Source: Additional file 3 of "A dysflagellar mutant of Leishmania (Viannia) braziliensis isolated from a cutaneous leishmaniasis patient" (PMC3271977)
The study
The authors characterise EFSF6, an isolate of the protozoan parasite Leishmania (Viannia) braziliensis grown from a skin biopsy of a cutaneous leishmaniasis patient in Goiás, Brazil. They examine its form by light and electron microscopy, type it, and test its infectivity in macrophages, mice and sand flies. The reference strain M2903 is used for comparison.

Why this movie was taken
It is part of the first description of the isolate in live culture. It shows EFSF6 parasites, grown as the culture (promastigote) stage in M199 liquid medium, 72 h after starting the culture at 1 × 10^6 parasites/ml. A companion movie shows M2903 under the same stated conditions. Single panel, phase contrast, no fluorescent marker or stain; the yellow-brown tint is not a label. The clip is described as a representative 30 seconds; it has 968 frames. No clock or scale bar is printed, and the movie's magnification is not stated.

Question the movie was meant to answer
How are the live EFSF6 parasites arranged in culture, and what movement, if any, do they show?

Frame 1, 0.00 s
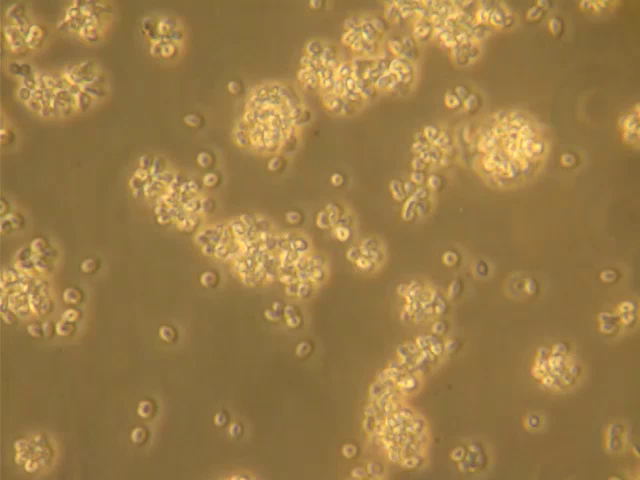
These cells are *Leishmania braziliensis* promastigotes, the form that lives in the sand fly gut, growing here in liquid medium. A typical promastigote is a slender spindle with one flagellum at its anterior end. In other *Leishmania* cultures the flagellum usually beats from tip to base and pulls the cell forward, and in the fly it also anchors the parasite to the gut lining. Promastigotes multiply by lengthwise fission, and in culture they can gather into rosettes with their flagella pointing inward. The movie asks how this isolate arranges itself and whether it moves.

At 72 h the EFSF6 parasites are strongly aggregated. Most sit in compact balls or in long, joined clumps, with a minority single or in twos and threes between them. Many bodies are short, oval or round rather than spindle-shaped, although some of the roundness could come from viewing cells end-on. In several small groups the bodies radiate like petals, which suggests rosettes. Flagella cannot be made out at this resolution, so whether they hold the centres together is a guess; sticky surfaces or daughters that failed to separate after division could also produce clumps. One frame cannot show whether any cell is swimming or beating its flagellum.

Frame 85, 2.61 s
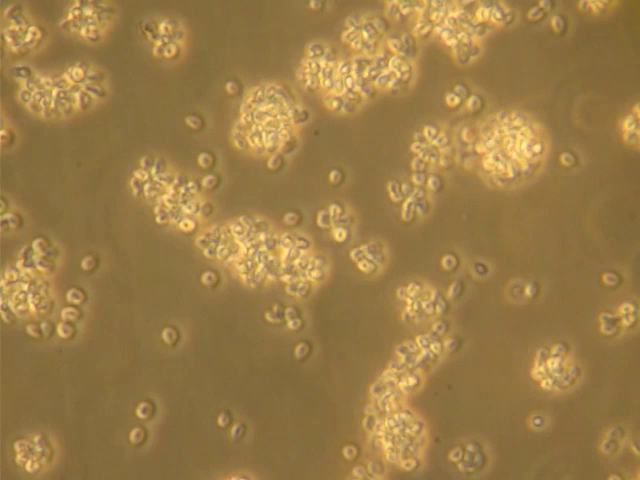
The EFSF6 promastigotes stay in place and hold together, and none swims away. In other *Leishmania* cultures, a free-swimming promastigote usually covers several body lengths within a couple of seconds. Here the single cells shift by only a fraction of a body length, in differing directions, so neither forward swimming nor a shared current explains their movement. Some turn or tilt, including the dark, narrow cell among the scattered singles and the loose pair near the bottom. For cells this small, thermal jostling could account for this, though weak flagellar beating remains possible.

The large balls and joined clumps keep their outlines, with no clear joining or release, so their attachments outlast these movements. Small groups are looser: the petal-like group beside the long central clump becomes more compact and angular, probably as its members pivot or the whole group tilts. Flagella remain unresolved, so what drives that rearrangement is uncertain.

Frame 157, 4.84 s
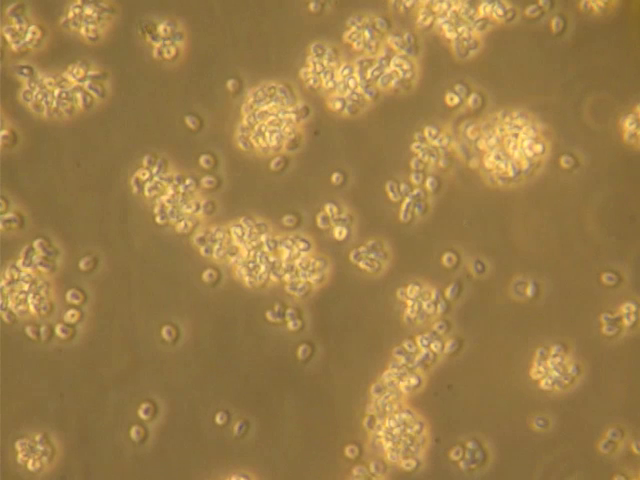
The EFSF6 parasites are still turning in place rather than swimming: single cells end this interval close to where they began. The dark, narrow cell among the scattered singles swings its long axis round, and a lone cell near the lower right changes from a round outline to an oval one. This supports the earlier suspicion that some of the roundness is end-on viewing, although even the ovals are short for promastigotes.

The small group beside the long central clump, which had looked compact and angular, now spreads into a flatter, wider shape without visibly losing or gaining cells. That favours a loosely held cluster tilting or flexing over its progressive tightening. The large balls and clumps barely reorient. Thermal rotation falls steeply with size, so this contrast fits passive jostling, although contact with the chamber floor could also hold large clumps still. Weak flagellar beating cannot be excluded, but it produces no visible travel.

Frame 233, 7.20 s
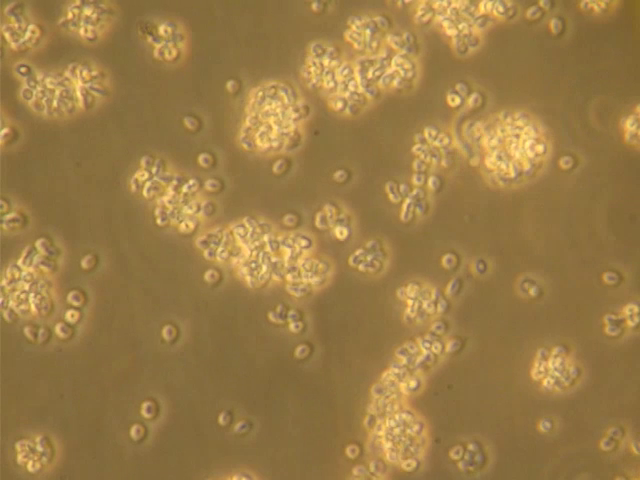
The EFSF6 parasites continue to rotate and jitter without swimming, and the lone cells remain in their neighbourhoods. The isolated cell below the large central ball changes from a round to a sideways oval outline, while one of the two cells near the bottom swings its long axis round. A close pair right of centre, previously one clear body with a shadowed partner, now shows two distinct bodies. Turning or a change in depth explains this better than division, which takes far longer than two seconds.

The small group beside the long central clump returns from its flattened shape to an angular one. That reversal strengthens the case for a loose cluster rocking back and forth. At the edge of the upper-left clump, a projecting cell changes outline yet stays attached, probably pivoting at its contact point. Larger aggregates neither shed nor recruit cells visibly, so adhesion outlasts this jostling. Thermal motion remains sufficient, though weak, unresolved flagellar beating could contribute.

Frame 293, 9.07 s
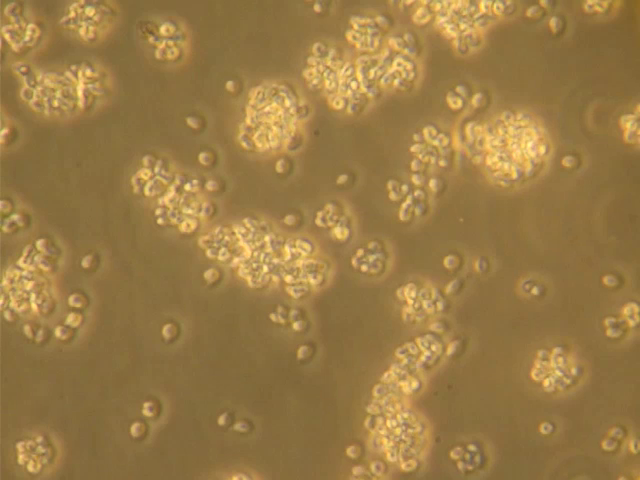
The EFSF6 parasites still show no swimming, even over nine seconds: a lone cell near the lower right has crept about one body length from its start, the other single cells less, and small groups flex without losing members. The petal-like group beside the long central clump rounds up from its angular outline within about the first second, then stays fairly rounded. This is another turn in its changes of shape, and fits a loosely joined cluster tilting as a unit. The lone oval below the big clumps now looks narrower and tilted, probably by rolling, while the two cells near the bottom lie closer together, though contact or adhesion cannot be established.

Many separated cells change shading together, so a small focus shift probably contributes, and some of the round-to-oval changes I earlier read as turning may be partly optical. The close pair right of centre again looks unequal, further weakening division as an explanation. Large aggregates hold their outlines. Adhesion is therefore stable, while thermal jostling remains the simplest driver; weak flagellar beating is unresolved.

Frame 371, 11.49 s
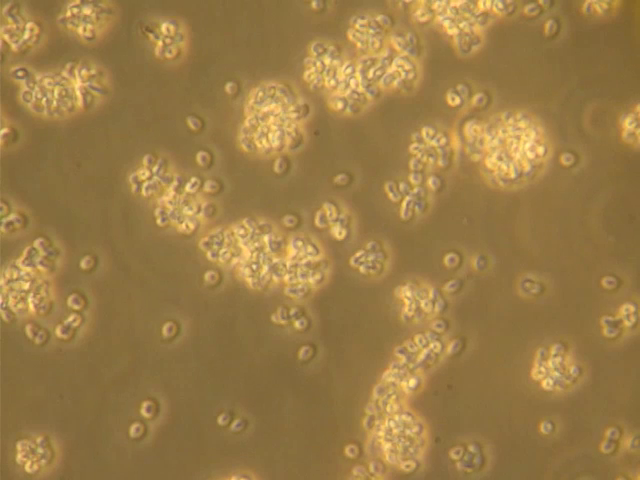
The EFSF6 parasites remain clustered and still do not swim: after another 2.4 s each lone cell is within about a body length of its start, and no cell visibly joins or leaves a clump. The petal-like group beside the long central clump goes from rounded to roughly triangular, changing mostly between about 9.9 and 10.7 s and then holding that shape. Its repeated return to an angular form fits a loose cluster tilting back and forth better than one that is tightening or breaking up.

The lone oval below the big clumps swings its long axis back toward horizontal, which fits rotational jostling. The single cell under the large central ball looks narrower and more upright, so it probably turned too. Cell outlines sharpen across much of the field, however, so focus may contribute to these shape changes.

The large aggregates keep their overall form. Adhesion therefore dominates the arrangement, and nothing here requires flagellar propulsion, although weak beating would remain unseen.

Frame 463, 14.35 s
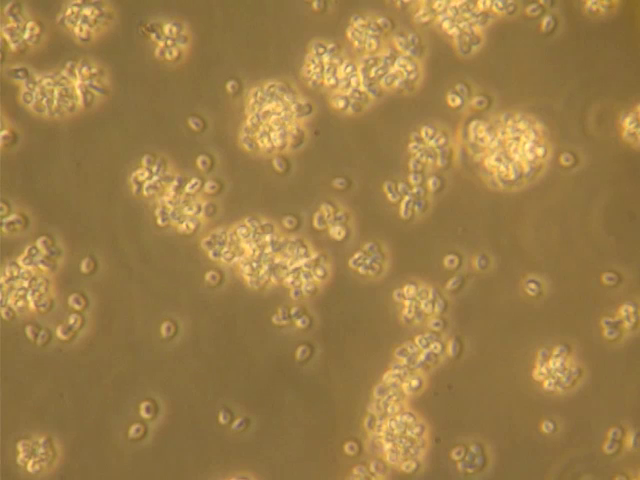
The EFSF6 parasites keep their clustered arrangement and still do not swim: lone cells turn or shift by less than about a body length, and no cell visibly joins or leaves an aggregate. The clearest change is in the long central clump. Its right-hand lobe, set off by a notch for most of the interval, tilts in the last half second so that the notch closes and the top edge slopes. The lobe stays attached, which suggests a flexible junction between subclusters rather than fusion. This refines my earlier view that the large clumps barely reorient: parts of them can flex.

The small petal-like group beside it stays roughly triangular, so its rocking is irregular. The close pair right of centre again looks like one bright body with a shadowed partner, which further favours turning or a depth change over division. Passive jostling remains sufficient. The lobe's tilt looks quick, but the compressed video fully renews its picture only about every 0.75 s, so its true speed is uncertain and is no sign of active beating.

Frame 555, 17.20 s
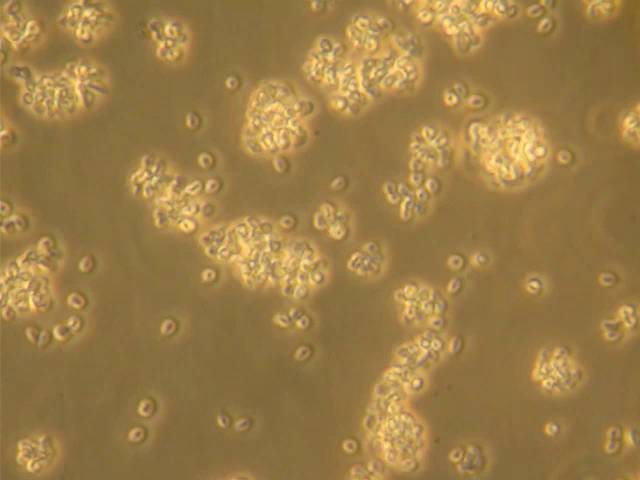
The EFSF6 parasites remain adherent and still do not swim, while the long central clump shows that its flexing is reversible. Its right-hand lobe, which had just tilted so that the notch closed, swings back: the notch reopens by about 15.8 s and persists, with no visible loss of cells. This supports a flexible junction between two subclusters rather than fusion or the start of a split.

Single cells mainly reorient. The lone oval left of the large central ball turns from lying obliquely to nearly upright, mostly by 15.8 s, while the one below the long clump tips the other way, each shifting by less than a body length. The two cells near the bottom draw slightly apart, so their earlier closeness was probably not firm attachment.

Motion that reverses and differs between neighbours fits thermal jostling of loosely linked cells. Weak beating of unresolved flagella could still contribute, but it produces no sustained travel.

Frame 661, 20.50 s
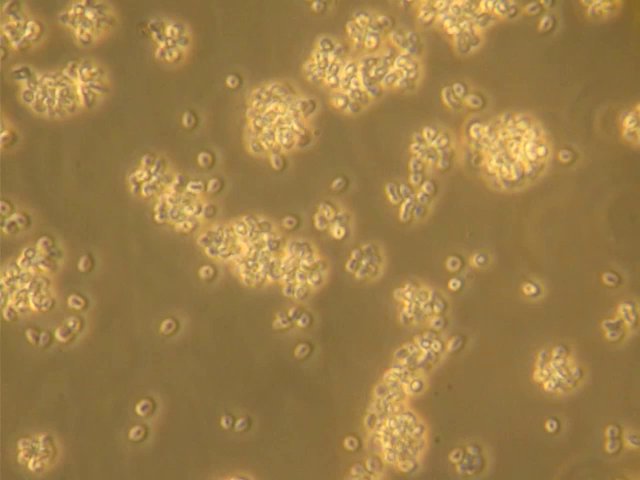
The EFSF6 parasites keep their clustered arrangement, and lone cells still only turn or shift by less than a body length, so there is no swimming. The petal-like group beside the long central clump loses its triangular outline and ends rounded, with its bodies again spread around a central one and no visible loss of members. This return to an earlier form fits a loose rosette-like cluster tilting as a unit, rather than steadily tightening or falling apart.

The cell under the large central ball becomes more upright and sits close against it, suggesting tethering, although overlap in depth could look the same. The two cells near the bottom draw together again, so their spacing fluctuates without showing a bond. Farther right, one oval cell becomes round and bright, probably turning end-on, while its neighbour broadens into a sideways oval.

These differing, reversible motions fit thermal jostling under persistent adhesion; weak, unresolved flagellar beating remains possible.

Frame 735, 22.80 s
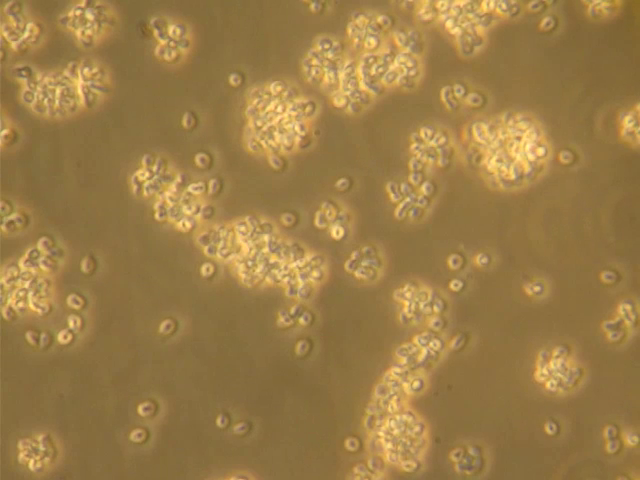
The EFSF6 parasites still flex and turn in place without swimming, and the long central clump repeats its earlier movement. In its right-hand lobe a bright cleft appears by about 21.7 s; the lobe then tilts at about 22.2 s, closing the notch and sloping the top edge, and holds that position with no visible cell loss. A second closure supports a lasting, flexible junction between subclusters. The petal-like group beside it changes from rounded to roughly triangular by about 22 s, another reversal that fits a loose cluster tilting. The large central ball also fills out slightly as a cell becomes distinct at its upper rim, so even compact aggregates are not rigid.

Near the left-hand clump, two touching cells that looked like one elongated body become two rounder, distinct bodies. They probably turned more end-on or shifted slightly apart; the frames cannot show whether they are sisters finishing division. The cell under the large central ball tips obliquely but keeps its contact, modestly favouring tethering over chance overlap.

Lone cells still travel less than about a body length. Thermal jostling within persistent adhesion remains sufficient, with weak, unresolved flagellar beating possible.

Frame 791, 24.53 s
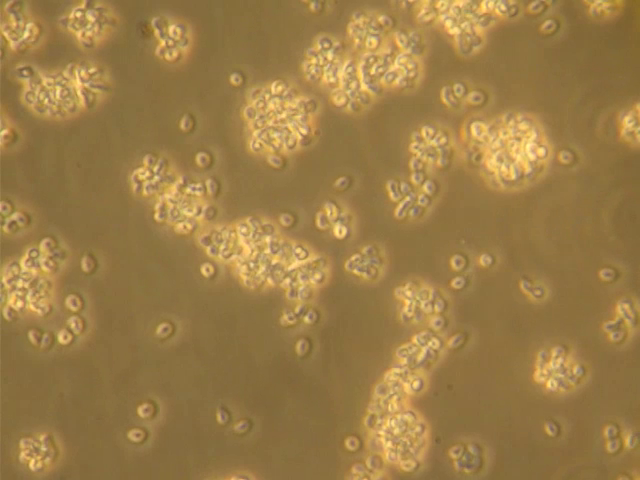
The EFSF6 parasites stay adherent and still do not swim, while loosely held groups keep turning. The petal-like group beside the long central clump rounds up briefly by about 23.1 s, then returns to a triangle by about 23.7 s and keeps it, with no visible loss of members. That half-second reversal suggests its members are joined flexibly and tilt together.

The large central ball begins a larger change just before this interval ends: from about 24.3 s different bodies become distinct on its surface, including round ones at its left edge. The ball may be rolling, or its surface cells shifting. The cell under it tips further toward horizontal yet keeps its contact, as expected of a tethered cell pivoting.

The close pair right of centre again resolves from one bright body with a shadowed partner into two distinct bodies lying obliquely. This repeated alternation points to a turning pair; whether they are recent sisters remains unknown.

The long clump's right-hand lobe stays tilted, with a rounded cell now distinct at its upper edge. That cell probably rolled or came into focus, since no cell is seen arriving. Thermal jostling remains sufficient, with weak, unresolved flagellar beating possible.

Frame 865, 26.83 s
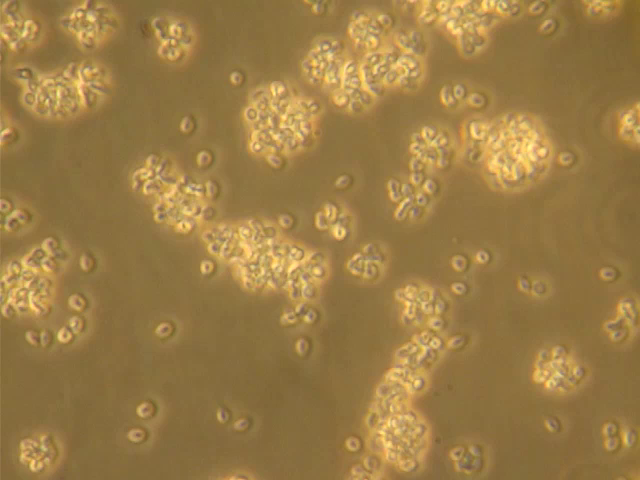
The EFSF6 parasites remain adherent and do not swim, but the large central ball rearranges more than any compact aggregate has so far. Over roughly the first second of this interval different bodies come into view across its surface and separate, petal-like ends line its edge, while its size changes little and the cell beneath it stays in contact. Neighbouring clumps do not change as much, so a whole-field focus shift is unlikely; the ball probably rolls slightly or its cells shift against one another. Cohesion therefore holds cells together without locking them rigidly.

The long central clump also flexes. Its right-hand lobe leaves the tilted position at about 25.5 s: the upper edge fills out into a fuller shoulder and the bright cleft shortens. The notch does not reopen, so this is a new arrangement rather than a return, with no visible cell loss.

The petal-like group becomes blockier by about 25.7 s, then looks partly triangular again with its members together. The obliquely lying pair farther right swings toward horizontal late in the interval and shows a clearer gap, which may only be exposed by turning and is no evidence of completed division.

Lone cells still shift by less than about a body length. Thermal jostling under persistent adhesion remains sufficient, with weak, unresolved flagellar beating possible.

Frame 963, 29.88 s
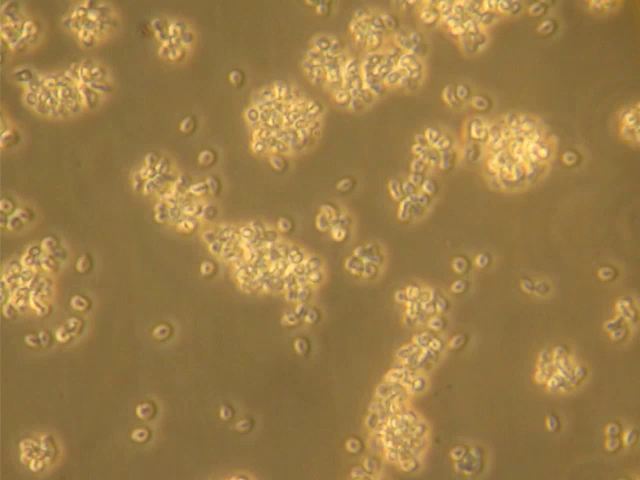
The EFSF6 parasites approach the end of the clip much as they began it: adherent, flexing and turning in place, with no cell swimming away and no clear joining or release. One slow approach stands out. The single cell above the long central clump has drifted about a body length since the start and now lies almost against the clump's upper edge. Its path is unhurried and wandering, so diffusion could bring a cell close enough to stick, though contact is not established.

The oblique pair farther right closes its gap by about 27.0 s; a thin seam shows again only briefly, so the earlier gap was not lasting separation. Beside the left-hand clump, two cells that had become rounder and distinct again resemble one elongated body, which fits a turning pair better than completion of division.

In the long central clump, the bright cleft lengthens again at about 27.2 s and shortens by about 29.3 s, so its right-hand lobe is still flexing. The cell under the large central ball remains against it, further supporting tethering.

Overall, persistent adhesion with small motions fits thermal jostling. Unresolved flagella leave the rosette mechanism open: the cells may lack effective beating, or beat too weakly to travel.

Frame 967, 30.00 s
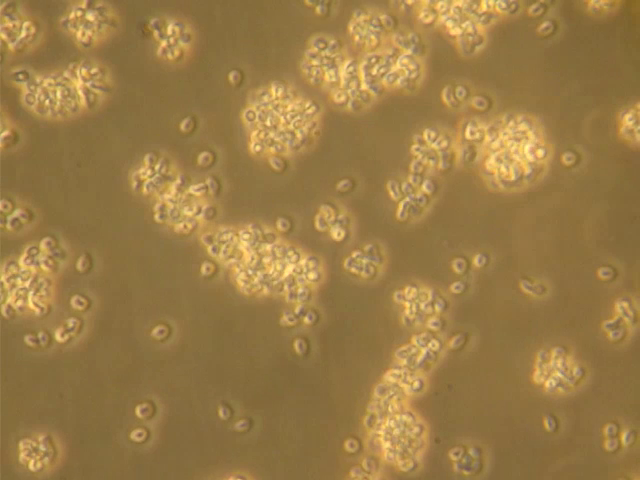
The EFSF6 parasites stay adherent in this last 0.12 s, too short a time to show much swimming or any growth, but two structures change shape. The oblique pair farther right looks narrower and more overlapped along a steeper diagonal by the end, without visibly parting. That fits a small pair rolling together, probably by thermal jostling, though a slight depth change could add to it, and it weakens any reading of their earlier gap as separating daughters. The long central clump also shifts and rearranges a little along its middle and right-hand lobe, continuing the flexing seen before, with no member lost.

Lone cells and large clumps alike move slightly in the same direction, which points to a shift of the whole view rather than propulsion. The change in this final step is larger than usual, so a few moments of recording may have been dropped. The clip therefore closes with lasting adhesion and no visible swimming, while flagellar beating and the rosette mechanism remain unresolved.

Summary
*Leishmania braziliensis* promastigotes usually swim by beating a single flagellum, and in culture some gather into rosettes. Here the EFSF6 parasites stay aggregated for 30 s, and none swims away. Cohesion holds most of them in balls and joined clumps, while the rest are single or in small groups. Lone cells turn, tilt and wander, most by less than a body length; the farthest, near the lower right, drifts about one and a half body lengths by 17.20 s. The mean squared distance covered by tracked lone cells rises nearly in proportion to time, as diffusion predicts and sustained swimming does not.

Aggregates flex. The petal-like group beside the long central clump alternates between rounded and angular outlines. That clump's right-hand lobe tilts at about 14.2 s, its notch reopens by 15.8 s, it tilts again at 22.2 s, and at 25.5 s it takes a new arrangement without the notch. The close pair farther right looks double (7.20 s), nearly single (17.20 s) and double again (24.53 s), which fits tumbling better than division. The large central ball rearranges its surface between about 24.3 and 25.5 s, so even compact aggregates are cohesive but not rigid. Thermal jostling, with some focus change, can explain this; weak beating is not excluded.

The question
The movie answers the question partly. It clearly shows the arrangement: from 0.00 to 30.00 s most parasites form compact balls or long clumps, with fewer singles and small groups. Some groups look like rosettes, best seen in the petal-like group at 0.00 and 20.50 s, but unresolved flagella prevent confirmation that they meet at the centre.

It also shows that movement is local and without visible swimming; comparing 0.00, 17.20 and 30.00 s shows lone cells still in their neighbourhoods. In the companion M2903 movie some single cells do cross the field, one covering roughly ten body lengths in 3.5 s, and many rosettes coexist with free cells, so the lack of swimmers here is not a limit of this kind of recording. Flagella are not clear even on those swimmers, so whether EFSF6 flagella beat weakly, are short or are absent cannot be decided. One field per isolate cannot represent the whole culture.

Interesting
1. Many bodies are short ovals or rounds, and they stay short as they turn. A few taper at one end, and the left cell of the two near the bottom carries a faint, short projection at one end in most of the clip, which might be a short flagellum. In *L. mexicana*, promastigotes that cannot build an external flagellum are also shorter and immotile (PMC6282073), so a flagellar defect would fit both features; a rounded or stressed form would too. I am fairly sure of the outlines in this field, unsure of the projection and the cause. Electron microscopy, flagellar antibody staining and viability dyes over several culture days would test it.

2. The long clump's lobe tilts more than once and the large ball rearranges, suggesting flexible junctions between cells and subclusters. I am moderately sure of the flexing, but not whether it is passive or how fast it is. Tracking live and fixed clumps at high frame rate would test for movement beyond thermal motion.

3. The small group below the long clump shifts by about a body length and seems nearly in contact with it by 24.53 s, remaining there at 30.00 s; a single cell above the same clump drifts to its edge by 29.88 s. Clumps might grow by capturing neighbours rather than only by daughters staying together. My confidence is low, because overlap in depth could mimic contact. Mixing two fluorescently labelled lines would distinguish mixed from clonal clumps; longer imaging would show whether contacts last.

